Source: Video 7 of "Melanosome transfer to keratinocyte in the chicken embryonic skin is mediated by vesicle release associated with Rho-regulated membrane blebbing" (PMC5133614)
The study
The authors electroporate genes into neural crest cells, the melanocyte precursors, of embryonic day 2 (E2) chicken embryos (pigmented Hypeco nera strain). They later peel off skin, keep it as intact three-dimensional tissue in agarose-containing medium, and film the labelled melanocytes by confocal microscopy.

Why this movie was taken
It is the Rho-inhibition condition, paired with a control movie of melanocytes expressing EGFP only. Doxycycline given at E7 switched on botulinum C3, a Rho inhibitor, together with membrane-tethered gapEGFP; the skin was filmed at E9. Green is gapEGFP, marking the plasma membrane of electroporated melanocytes. The grey background appears to be transmitted light showing surrounding skin (not stated). Single panel, no printed clock or scale bar. The stated timing is one image every 10 s for 190 s, but the file has about 70 distinct frames, so its match to this description and its real timing are unsure.

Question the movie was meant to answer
How do the shape and surface of a melanocyte and its processes behave over time when Rho is inhibited?

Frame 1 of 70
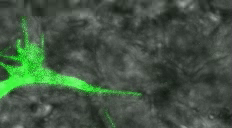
This is one dendrite of a melanocyte in living embryonic skin, outlined by gapEGFP, which is tethered to the plasma membrane and so reports surface shape rather than pigment or Rho activity. Melanocytes reach the skin from the neural crest and extend dendrites among keratinocytes, to which they pass melanin. The background gives this as the C3, Rho-inhibited cell, but that is doubtful. The paper's wide-field movie of three melanocytes shows this same dendrite making the same movements, so the two cannot be an EGFP control and a separate C3 cell. They fit instead the paper's described pair on actively motile E7 melanocytes, a projection of seven focal planes with an enlarged dendrite tip, for which only gapEGFP is mentioned. This cell's Rho is therefore probably normal, and I do not read its behaviour as an effect of C3.

At the start, the dendrite has a thick, curved trunk that narrows into a long, pointed process, and a broad side expansion bearing several thin, filopodium-like spikes. The outline is largely smooth, with no clear round bleb. Blebs swell when a contractile cortex, often under Rho and ROCK, pressurises the cell, whereas sheets grow by actin assembly (PMC3989058); this outline suggests the second, though one frame cannot show it. Alternatively, the spikes could be retraction fibres left by withdrawing membrane; their movement should help decide. The separate thin labelled strand below belongs to a neighbouring melanocyte, whose body lies outside this view but inside the wide field.

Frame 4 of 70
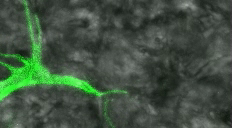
The melanocyte is remodelling its side expansion from a broad sheet into a narrow dendrite. The web of membrane between the spikes first draws into a straight edge, then narrows to a stalk that forks into two long, thin processes. The right-hand spike's tip also advances well beyond its starting point, which favours active, probably actin-driven extension over a purely passive retraction fibre, although movement into the focal plane could add to it. In mouse melanoblasts, Rac signalling through Arp2/3 drives such protrusions (PMC7687863).

The pointed process meanwhile shortens steadily and bends, while the trunk tapers more abruptly at its base. Myosin contraction, actin disassembly or membrane tension could pull it in. A low lobe rises briefly on the trunk's shoulder and flattens again; it looks more like a small ruffle than a round bleb, so the smooth-surface reading still holds.

The lower strand, a neighbouring melanocyte's process, lengthens until its tip meets or nearly meets the base of the trunk's thin thread. The two cells are thus probing the same space. The trunk was already withdrawing before they met, so contact did not start its retreat.

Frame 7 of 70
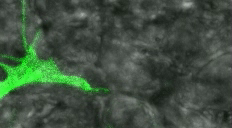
The melanocyte is withdrawing its long processes while spreading membrane at their base. The trunk's end retracts steadily and becomes blunter, carrying its thin terminal thread back with it. Myosin contraction, membrane tension or actin disassembly could drive this, and the membrane label cannot tell them apart. Of the forked pair, the right prong shortens, while the left kinks and then straightens, as if tension along it changed.

Between this fork and the trunk, a broad lobe swells with a rounded edge, then becomes a larger, angular sheet with a pointed corner. Its rounded phase could suggest a bleb, but this shape and its broad base fit a lamellipodium or ruffle better, probably from Rac-driven actin assembly. gapEGFP alone cannot show actin.

The neighbour's strand parts from the trunk and draws back the way it came until only its tip remains at the edge of view. Both processes therefore retreat after the meeting. This could be contact repulsion for the visitor, but the trunk was already in retreat.

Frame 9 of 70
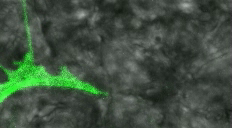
The melanocyte has stopped withdrawing its trunk and is moving membrane, probably with cytoplasm, into the thin terminal thread. The thick part advances outward until it reaches nearly to the thread's end, while the outermost tip stays almost in place. The tip is probably anchored to matrix or neighbouring cells, so the thread could guide regrowth, and the earlier retraction was one phase of a reversible cycle.

The broad sheet sinks and divides into a low lobe near the fork and a pointed protrusion nearer the tip. This could be a ruffle travelling along the trunk, or one patch collapsing as another forms; the intervals are too coarse to decide. Either fits shifting actin assembly better than a round bleb.

The fork's right prong is lost by retraction, merging or leaving focus, and a side spike shortens to a stub. The left prong persists, straight, while its base slides toward the trunk's tip, suggesting it is held under tension farther out.

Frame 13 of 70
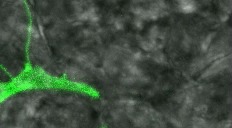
The melanocyte is pulling in the webs at the bases of its processes and leaving thin threads behind. The tall cone under the long prong shrinks to a small knob. The prong stays straight at first, then its lower part briefly thickens and bows sideways, and finally it thins into a gentle curve. It has probably gone slack, so the tension I inferred earlier was at best temporary. The thickening could be membrane and cytoplasm draining through the prong or a ruffle beside it; a slight focus or tissue shift may add to the bend. Another web nearer the cell body likewise narrows to a thread.

The trunk's terminal thread is drawn in early, then the blunt tip stalls, so its anchorage was also temporary. The pointed protrusion becomes a spike and then a stub, while a low, broad lobe rises again beside the prong, without becoming a round bleb.

The trunk's concave edge stays smooth throughout, so remodelling is local, perhaps because neighbouring tissue or a stable cortex holds that side.

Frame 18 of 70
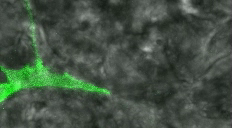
The melanocyte swings back from withdrawal to spreading, rebuilding membrane where it had just thinned to threads. A thin, evenly labelled sheet fills the angle between the side thread and the long prong, within one or two frames, then persists. Its edge hangs in a concave arc between these processes, as expected for membrane stretched between two attachments. Lamellipodial actin assembly probably drives it.

As the sheet forms, the prong's base jumps toward the trunk's tip while its outer part moves much less, so the prong straightens and tilts. Its base is evidently mobile along the trunk, and a small cone re-forms there at the end.

The blunt tip stays stalled at first, then tapers and advances modestly, so the retraction was again reversible. The side stub flattens, and a low, angular corner later rises near its position. With no round bleb, this activity still looks like sheet and ruffle remodelling, driven more by actin assembly than by cortical pressure.

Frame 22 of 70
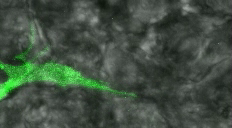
The melanocyte switches from spreading its side sheet to extending its trunk, pushing out a thin process that mostly lengthens in one step and then holds its length. A parallel spike appears on the shoulder, thickens into a bright pointed lobe, and is absorbed into a broad swelling as the trunk fattens. Membrane and cytoplasm are probably moving outward behind the extending tip, with Rac- or Cdc42-driven actin assembly a likely motor. The swelling is rounded, but it spans the trunk's width and grew out of a spike, so a broad lobe or ruffle fits better than a discrete bleb.

The long prong dims and loses its outer part, then its lower end bends abruptly toward the cell body onto a small flared foot, while a faint spur rises beside it. It may have lost its outer anchorage and gone slack, though fading largely in place could mean it is leaving focus.

The concave edge, which I had called stable, now bulges slightly, so that side can deform too.

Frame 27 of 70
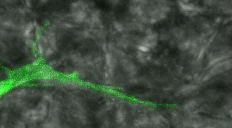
The melanocyte resumes lengthening its trunk process after a brief stall with a slight pull-back, and the tip then advances steadily, step after step, to far beyond its earlier reach. Sustained extension fits active assembly, probably of actin and perhaps microtubules. The trunk thins as it lengthens, while its swelling shifts back toward the side cone, so my earlier idea that membrane and cytoplasm were following the tip outward now looks doubtful.

At the cone, the faint spur grows into a second prong with a web between the two. Their bases then converge into a Y, and the original prong fades, leaving the newcomer as the main side process. Loss by retraction, merging or defocus cannot be separated.

A thin strand also lengthens from the cell body beneath the trunk. It belongs to this cell and is distinct from the neighbour's strand seen at the start. The concave edge flattens again, and a small angular knob rises on the shoulder; no round bleb appears.

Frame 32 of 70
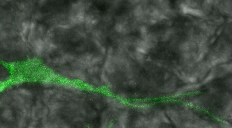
The melanocyte drives its trunk process outward, then branches it while taking up its competing side process. The tip advances quickly and, as the wide-field movie shows, reaches only slightly beyond the edge of this view before it begins to pull back, so the outward run ends here. Behind it, a faint spur from a small thickening lengthens over successive steps into a second long branch, running close beside the first before diverging. Local actin assembly probably starts this branch, with microtubules perhaps supporting it.

The side prong shortens stepwise and disappears, leaving its cone as a broad, flat-topped sheet with tiny spikes as the adjoining web fills in. Its membrane is probably reused locally, though defocus may contribute. The proximal trunk also thickens, partly restoring the idea that material follows the extending process outward.

The strand beneath the trunk shortens and merges or fades. Late on, a neighbouring melanocyte's arm briefly pushes its tip and a fine spike into view below, without reaching the trunk. Small corners on the trunk flatten or shift without rounding into blebs.

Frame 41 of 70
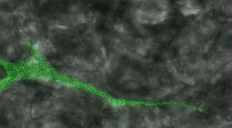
The melanocyte reverses its priorities, withdrawing the long trunk process and its new branch while rebuilding the side process it had just absorbed. The flat-topped sheet first gathers into a pointed cone, holds that shape, then narrows and sends out a short, bent prong. Local actin assembly probably drives this regrowth. The trunk tip meanwhile draws back from the edge of view, and the newer branch fades and is lost, leaving a single thin thread. Its loss could be retraction, merging with its neighbour or defocus.

Growth at one site has now twice accompanied loss at the other, so the processes may compete for membrane or actin regulators, though two swings cannot prove it. The cone rises as early as the withdrawal begins, so it is not simply refilled by retracted material.

A spike on the trunk disappears, and the trunk becomes smooth and straighter, as if under tension. An angular node remains where the branches separated, probably gathered-in membrane; no round bleb forms as the process retracts.

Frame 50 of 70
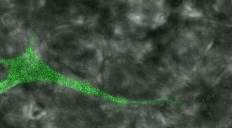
The melanocyte withdraws at both ends at once, then regrows at both, which weakens my idea that the two compete. The trunk's thread shortens steadily through frame 46, while the side prong is lost and its cone sinks to a low knob. The thread then recovers about half the length it had lost by frame 49, still thin and dim, as the cone rises again and sends up a fine spike. Local actin assembly and disassembly could drive each site, with no simple trade of membrane between them. The total labelled area beyond the node keeps falling while the thread lengthens again, so it regrows as a finer thread.

The middle of the trunk thickens early in the withdrawal and stays thick, while the angular node beyond it smooths into the taper. Membrane and cytoplasm from the retreating thread probably collect there. A short spur beside the thread appears and is lost, so this attempt at branching fails. The thickening remains elongated rather than spherical; no round bleb is visible, even during retraction.

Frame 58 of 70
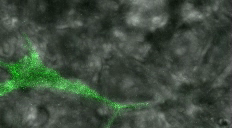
The melanocyte again withdraws its trunk thread, which shortens in steps, while a neighbouring melanocyte's process advances to meet it. This newcomer first appears as a speck well below the trunk, lengthens toward it, then joins at the bend where the trunk becomes thread, forming a Y. The wide-field movie shows it to be the thin tip of a neighbour's blunt arm, so it grew toward the trunk rather than budding from it. The thread was already shortening before they met, so contact did not start its withdrawal, and apparent contact does not show adhesion or fusion.

The trunk's thickening briefly forms a low shoulder, then spreads toward the cell body, probably as membrane and cytoplasm from the shrinking thread are redistributed. The shoulder is broad-based, so a bleb remains unlikely. The side spike shrinks until the cone carries only a stub by frame 56, then regrows and tilts by frame 58. Side process and thread thus shrink together before the side process alone reverses.

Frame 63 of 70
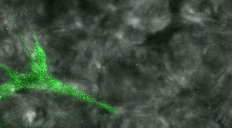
The melanocyte finishes drawing in its trunk thread and puts out a broad new side protrusion. The thread shortens to about the former Y junction, then the tip holds there as a tapered point. The visiting process loses contact and withdraws the way it came, leaving a gap before it disappears. The meeting was therefore brief, which argues against fusion or lasting adhesion, though defocus could hide a remnant.

At the cone, membrane sinks to a low base while the spike persists as a long, partly doubled prong. A new spur then rises on its trunk side and in one step becomes a bright, leaf-shaped lobe with a pointed tip, as the older prong dims. The trunk's thickening slims over the same steps, so some membrane and cytoplasm may feed the lobe, with local actin assembly probably shaping it. One flank is rounded, but the lobe is elongated and pointed and grew from a spur, so a folded sheet or ruffle fits better than a bleb.

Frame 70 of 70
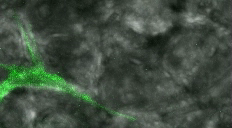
The melanocyte folds its leaf-shaped lobe back into a narrow stalk and ends by lengthening both processes together, further evidence against simple competition. The trunk swells as the lobe narrows, then slims as the thread starts to advance and the cone's base widens, so membrane and cytoplasm probably shuttle between these sites. The side process lengthens markedly in one step and leans toward the cell body, while the surrounding tissue stays steady, so refocusing is unlikely to explain it. Its lower part widens again, then thins, as expected of a ruffle rather than a bleb. The thread extends gradually, then holds, while a sheet fills the angle beside the cone.

Across the movie, extension, branching and retraction alternate with no clear round bleb. This fits a dendrite searching its surroundings mainly by actin-based sheets and spikes. Because this is probably a younger, gapEGFP-only melanocyte rather than a C3 cell, its smooth surface cannot be credited to Rho inhibition.

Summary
Melanocytes reach skin from the neural crest and extend dendrites whose shape depends on actin assembly, cortical contraction and attachment. This gapEGFP-labelled dendrite is probably not the C3 case. The paper's wide-field movie shows the same dendrite moving identically, and the pair fits its described movies of actively motile E7 melanocytes, for which only gapEGFP is mentioned. Those were described as 15 s intervals for 600 s, which does not fit 70 frames either, so I give frames.

The dendrite began with a spiky side expansion and a tapered trunk. By frame 4 the side membrane had narrowed into long prongs, while the trunk was withdrawing and a neighbouring melanocyte's process met it or nearly did. The trunk shortened until about 15, then extended to its farthest point at 30 and branched by 32, while the side process was taken up. The trunk thread then withdrew through 63, apart from a partial recovery at 46–49. Another neighbour's process touched it at 58–59 and left. The side process regrew, shrank and regrew again, formed a leaf-shaped lobe by 63, and lengthened along with the thread by 70.

Local actin assembly and disassembly probably drive these reversible cycles, with membrane and cytoplasm shifting between sites; none of these was labelled separately. In mouse melanoblasts, Rac signalling through Arp2/3 drives protrusion (PMC7687863).

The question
This movie probably cannot say what Rho inhibition does, because the cell shown is probably not inhibited. It does show how a melanocyte dendrite behaves: processes extend, branch, bend and retract, while the surface forms spikes, webs and broad or pointed lobes. I saw no clear round bleb. The most bleb-like swellings, at 7, 22 and 63, have broad bases, angular shapes or origins from spikes, which fit ruffles better. That judgement is by eye, and brief or out-of-plane blebs could be missed.

The paper's captions report that C3 markedly reduced blebbing. Its Y27632 movie, which I could compare, shows round blebs before the ROCK inhibitor and smoother cells with more filopodia after it. That supports blebbing needing the Rho–ROCK pathway, as in other cells (PMC3989058). Since this dendrite looks smooth and spiky probably without C3, a bleb-free outline alone cannot diagnose Rho inhibition; age and cell state could also decide it.

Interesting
1. Processes of neighbouring melanocytes twice approached the trunk and then withdrew (1–7 and 54–61). The trunk was already retracting before each meeting, so contact did not start its retreat, but the visitors left within a few frames. This could be contact repulsion or brief probing. Confidence is high that they are neighbours' processes and moderate for true contact at 58–59. Two-colour mosaic labelling with fast z-stacks over many encounters could test whether contact triggers withdrawal.

2. Protrusions concentrate on the trunk's convex flank, while the concave edge stays mostly smooth (9, 50, 70), despite a slight bulge at 22 and a strand beneath it at 27. Local actin regulation, curvature or neighbouring tissue could confine activity. I am fairly sure of the pattern, unsure of the cause. Imaging F-actin and Rac activity with labelled matrix, then locally photoactivating Rac, could separate these.

3. Growth and loss at the two processes sometimes alternate (27–41) but sometimes coincide (41–50, 63–70). From frame 21, their frame-to-frame length changes are uncorrelated (r about −0.1), so any coupling is loose. They may share membrane slowly while actin acts locally. Confidence is high for the pattern and low for mechanism. Volumetric imaging of both processes with an actin and a Rho sensor would test it.

